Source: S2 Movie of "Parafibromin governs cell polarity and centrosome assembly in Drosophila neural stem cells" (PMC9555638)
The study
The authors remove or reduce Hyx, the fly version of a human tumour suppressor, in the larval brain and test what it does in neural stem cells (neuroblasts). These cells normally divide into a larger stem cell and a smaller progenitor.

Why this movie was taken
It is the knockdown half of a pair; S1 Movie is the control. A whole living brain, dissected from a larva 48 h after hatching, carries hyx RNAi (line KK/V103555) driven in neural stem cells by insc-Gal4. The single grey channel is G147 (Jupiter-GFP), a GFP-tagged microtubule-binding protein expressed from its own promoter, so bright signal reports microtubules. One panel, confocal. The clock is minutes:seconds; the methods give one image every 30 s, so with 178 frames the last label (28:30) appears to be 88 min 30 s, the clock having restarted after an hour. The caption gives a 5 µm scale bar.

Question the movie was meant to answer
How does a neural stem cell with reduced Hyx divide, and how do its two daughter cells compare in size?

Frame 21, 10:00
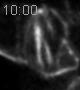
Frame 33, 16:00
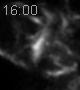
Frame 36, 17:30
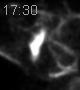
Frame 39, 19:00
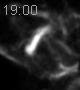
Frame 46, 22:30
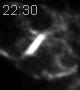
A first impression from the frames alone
The Hyx-depleted neuroblast furrows near mid-cell and leaves two territories of similar profile. Frames: the visible flank indents roughly midway along the spindle from about 09:30, and the two presumed daughters later differ only modestly in outlined area. Knowledge: a normal neuroblast leaves one large and one much smaller daughter. Inference: Hyx depletion may shift furrow position or erase cortical asymmetry. One plane, an unlabelled membrane and untraced lineage keep this short of proof.

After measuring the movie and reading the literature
Hyx-depleted stem cell splits into near-equal daughters
In this movie one fly brain stem cell with little Hyx pinches near its middle and leaves two daughters of similar visible size, whereas the one control cell leaves a large and a small daughter; this is the result the paper made the movie to show.

What this movie cannot test comes first: it has one focal plane, no membrane or fate marker, and one division that can be measured, so daughter volume, fate and the cause of any change are out of reach. Within that limit, the first reader's observation holds, and it is the result the movie was published to show.

A larval neuroblast normally leaves one large and one small daughter. Here, in 1 of 1 measurable Hyx-depleted divisions, the readable flank bends inward near mid-cell. It is slightly bent beforehand where a neighbour presses, but between frames 19 and 26 the indentation deepens from 4.2 to 11.3 pixels and moves inward. With cell ends taken from intensity profiles it lies at about 0.48-0.57 of cell length, against about 0.60-0.71 in the one control cell.

A bright midzone bar then persists with a territory at each end. Their traced areas differ by 1.0 to 1.4 fold between frames 48 and 106; the control daughters differ about threefold at frames 91-127. Several results go against a simple reading. From frame 94 the lower daughter is consistently 1.1-1.3 times larger by both methods, so they are similar, not identical. Four control traces gave only 1.7-2.2 because they followed inner boundaries, so the tracer can understate asymmetry. Watershed failed at earlier frames. A second Hyx-depleted division could have served as a replicate, but it leaves the field.

The pairing of sisters is inferred. A cell to the left that divides later could have been the missing large daughter; kymographs show it as a separate territory from the first frame. An off-centre section remains possible. The paper's membrane-marked telophases, 1.2 against 1.8 in diameter ratio, support near-equality, though with four knockdown cells.

The reader's two causes, a shifted furrow or lost cortical asymmetry, are not separated here. Fixed cells in the paper show lost polarity but also short spindles and weak asters, and both polarity and spindle guide furrow placement in normal neuroblasts. Polarity loss is plausible, not shown by this movie.

On novelty, the source text states that all hyx RNAi neuroblasts divided symmetrically, citing this movie, and Fig 2J shows this same cell beside a cartoon of two equal circles. Equal division was also reported for pfdn2 pins double mutants. Only a furrow-position number for one cell is left as new.

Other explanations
1) Wrong sisters: the left cell that enters mitosis at about frame 115 is the large daughter. For: it lies beside the bar. Against: a separate dark territory occupies the left from frame 1 and a boundary persists; the upper territory traces back to the upper bar end. No lineage label, so about 5-7%. 2) Oblique or off-centre section of an unequal division. For: one plane, outlines change between frames, sign of the difference varies. Against: near-1 ratio over many frames and the paper's fixed telophases agree. About 10%. 3) The notch is only a neighbour junction. For: 2-3 px bend before anaphase. Against: about threefold deepening with inward movement. About 5%. 4) The mother is itself an ectopic or previously symmetrically divided cell (authors say such cells exist). Would not alter equality but would alter its meaning. Open. 5) Spindle/centrosome defect, rather than polarity loss, equalises the daughters: shorter spindles and weak asters in fixed hyx cells. Open, not separable here.

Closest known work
PMC9555638 (source; passages read, figures viewed): same cell, same claim, plus membrane-marked ratio. Nothing substantive is left as new. PMC4812327 (passages read): pfdn2 pins double-mutant neuroblasts all divided equally (100%, n = 30); same outcome, different genes. PMC5680339 (passages read): polarity- and spindle-guided myosin flows set furrow position and sibling size; same general mechanism, Hyx not studied in the passages read. PMC4544045 and PMC10238489: search abstracts only, not opened.

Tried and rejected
Watershed at frames 44-76 leaked. Polar traces at frames 24 and 26 overlapped; control traces at 39, 41, 46 and 73 followed inner boundaries. Left cell as true sister: not supported by kymographs. Second division as a replicate: leaves the field, cannot be sized. My first-draft statement that the residual daughter difference is no larger than tracing error is withdrawn: from frame 94 the lower daughter is consistently 1.1-1.3 times larger in area.

